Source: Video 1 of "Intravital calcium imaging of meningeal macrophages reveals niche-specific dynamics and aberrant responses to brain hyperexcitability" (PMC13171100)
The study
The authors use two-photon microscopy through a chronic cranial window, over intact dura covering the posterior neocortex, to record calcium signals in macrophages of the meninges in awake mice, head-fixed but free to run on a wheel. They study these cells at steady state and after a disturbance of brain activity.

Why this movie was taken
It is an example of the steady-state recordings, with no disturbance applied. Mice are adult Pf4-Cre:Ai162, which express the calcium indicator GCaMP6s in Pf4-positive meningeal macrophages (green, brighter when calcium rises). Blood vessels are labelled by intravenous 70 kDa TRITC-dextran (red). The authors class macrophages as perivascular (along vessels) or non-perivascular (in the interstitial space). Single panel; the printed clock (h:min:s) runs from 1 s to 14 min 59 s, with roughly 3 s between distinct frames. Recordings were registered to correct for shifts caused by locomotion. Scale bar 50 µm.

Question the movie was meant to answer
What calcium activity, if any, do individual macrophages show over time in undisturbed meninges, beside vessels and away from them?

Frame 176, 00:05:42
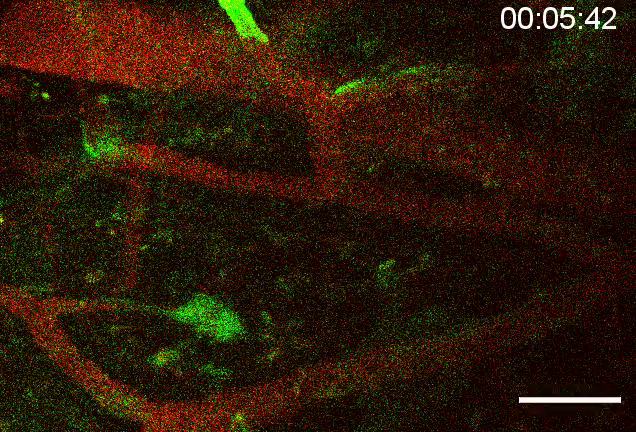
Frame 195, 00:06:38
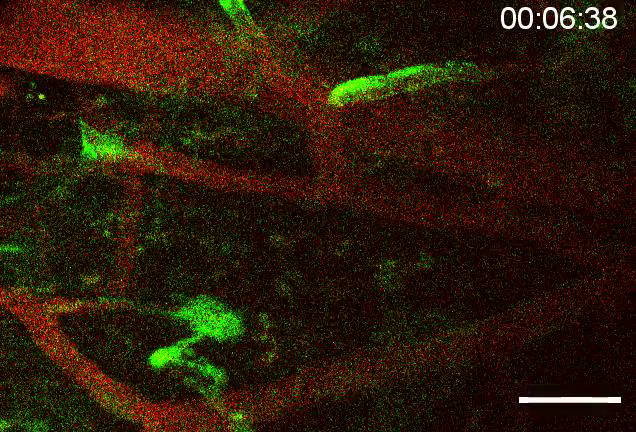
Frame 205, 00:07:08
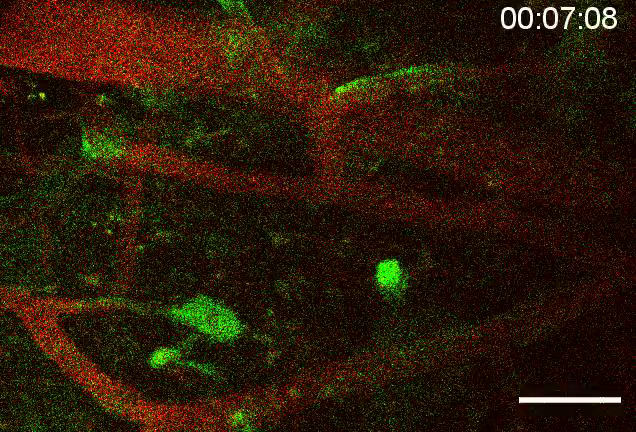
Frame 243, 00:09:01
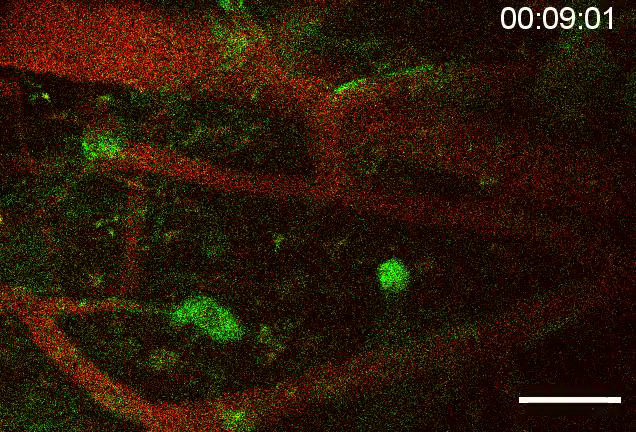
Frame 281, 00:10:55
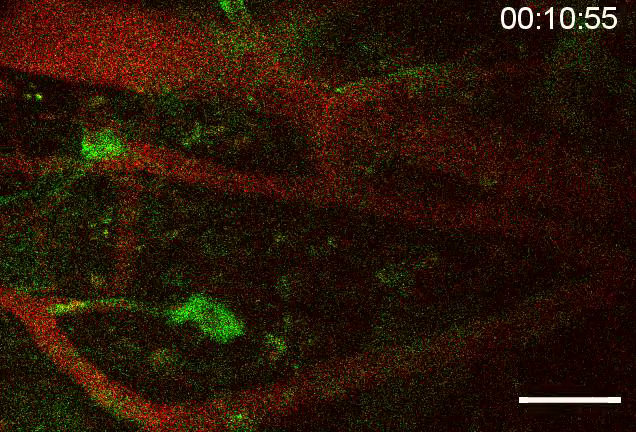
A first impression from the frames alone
The junction macrophage fills with calcium slowly from the same end twice. Seen: at 5:59 only the junction end is bright and by 6:26 most of the cell is. At 11:57 the junction half is bright, and by 12:21 the whole cell is. In the first-minute response at 0:26 the junction end is also the brighter one. The scale bar gives a length near 80 µm filled in roughly half a minute, a few µm/s at most. The notes timed the second spread but did not point out that start site and direction repeat. Known: calcium waves carried by store release usually travel faster. Inference: the branch point may be a fixed trigger zone, for example a mechanosensitive or ligand-exposed contact, with slow relay, diffusion or stepwise entry filling the rest.

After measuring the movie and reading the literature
One macrophage's calcium spreads slowly, twice, same direction
In two of three strong calcium responses, a macrophage-like profile (one cell or a few touching cells) on a mouse brain-covering vessel lit up first in the same thick part near a vessel branch, and the far end followed about 25 seconds later.

Macrophages on the vessels of the meninges brighten for tens of seconds when calcium rises. The first reader saw one slender cell by a vessel branch fill from the same end twice. I straightened it and timed the rise at every point against that point's own baseline and peak.

Two limits come first. Whether this is one cell cannot be tested without a structural label. And the pattern holds in 2 of 3 strong events: the first-minute event, already rising at the start, shows no direction (lag -1.7 s, -6.3 to 3.8).

In the other two, half-rise moved from 353 to 384 s and from 713 to 737 s, averaging 1.8 and 2.1 µm/s. The lags of 27.4 and 23.2 s far exceed the 2.5 s maximum of a simulated simultaneous rise. In-plane movement was small; a slight depth change in the last event is possible.

The start is not the branch tip but the thick part about 12-16 µm inside. The spread is uneven, and its border moves: the lower strip trails the near zone by 21.4 s in one event but 2.9 s in the next. That rules out a fixed barrier, or one fixed border between two cells.

Slow spread inside one macrophage remains the best reading, at about 50%. Several touching cells recruited in turn are nearly as likely. Outside the events, near and far parts correlate at only 0.11 although each signal is reliable, and weak distal-only rises occur. Simple diffusion fits arrival times less well than a straight line, without being excluded. Cause and mechanism are untested; a mechanosensitive contact at the branch has no support, because vessel width could not be measured cleanly under the bright cell.

The behaviour is not special to this cell. Three others in the field repeat their direction in 2 of 2, 2 of 2 and 3 of 3 events, some with lags under two frames; the right-hand vessel cell and the first event of the thin-process cell do not. In Video 2 one cell has the same end last in 2 of 2 full events, weakly.

The source paper reports propagating events in nearly all perivascular macrophages, with varied sources, and plots one spreading over 14 s. Figs 1-5 do not show whether one cell repeats its origin. Microglia in vivo show directional events that stop and go at branch points. Waves are quoted at 15-40 µm/s, so this average is slow, though it includes pauses and 3 s sampling. This is a modest new case of known behaviour.

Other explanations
1. Several abutting cells recruited in turn (about 40%). For: near-versus-upper/distal correlation outside events is 0.11 (0.12-0.13 after correction for reliability of 0.78-0.96), against 0.61 within the near part and 0.27 between upper and distal. My earlier excuse that dim-part noise explains this is withdrawn. Also a sharp time border in E3 and distal-only rises. Against: the moved border means at least three cells (near, lower strip, upper/distal), with the lower one joining different neighbours. Local signals within one cell could also give low correlation. Not excluded.
2. Focus change (about 5%). Residual in-plane shift SD 0.13-0.25 px; red upstream and in the trunk does not rise with the events. Against me: red over the distal segment rises in E3 (45.7 to 52; not E2, 51 to 49.3), perhaps green bleed-through, and local correlation falls after 720 s.
3. Brightness or display artefact (under 2%): excluded by normalised timing and null.
4. Vessel widening as trigger (cannot tell; would be compatible with 1 or the main reading): trunk and upstream widths show no repeatable change beyond about 1 SD before onset; the branch at the cell reads wider in both events (19.9 to 22.1; 19.7 to 22.9 px) but bleed-through contaminates it.
5. Overlying cell active at 209-290 s touches 50-60 px, and rises again late in E3, but not during the E2 spread or early E3.

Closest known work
Nearest: PMC12772526 (opened in part; microglia in vivo, 2026): directional propagating events, speed, and 'stop and go' pauses at branch points, with two examples from one process segment at different times. Same: directional spread with pauses in a resident phagocyte. Differs: microglial processes, not perivascular macrophages.
PMC13171100 (source, opened): slow intracellular spread in meningeal macrophages; no repeat of origin within a cell.
PMC4300085 (opened in part): model of abortive and propagating waves; quotes 15-40 µm/s in fully active cells at room temperature.
PMC13206805 (opened in part): zebrafish macrophage transients at wounds; no within-cell spread in passages read.
Taghdiri 2021 and Leon Guerrero 2024, cited by the source, were not found and not read.
Left as new: only the repeat of start zone and order in 2 of 3 events of one profile, with its average speed.

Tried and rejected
First-minute event as a repeat: rejected. Branch tip as origin: rejected. Fixed barrier or one fixed two-cell border: rejected, the border moves. Noise as the reason for weak near-far correlation: rejected, reliability is high. Matrix factorisation for one versus two cells: inconclusive. Vessel width as trigger: undecidable.
Other cells in the field, far-minus-near lag: bottom-left 17.1 and 3.0 s (2 of 2 same direction, the second from an already raised baseline); top cell 1.5, 6.7, 4.8 s (3 of 3, some below 2 frames); left cell body to right arm 10.6 and 3.9 s (2 of 2), left arm 7.5 s (1 event). Bright bodies near clipping may exaggerate these, and no null was run for them. Thin-process cell: 1 clear of 2 (34.2 s; first-minute 4.1 s, -1.9 to 14.5, with almost no rise). Right-hand vessel cell: first-minute event shows no direction and its 650-730 s event rose nearly together, then dipped on one half, so not counted. A repeated start zone is therefore not special to the junction cell.

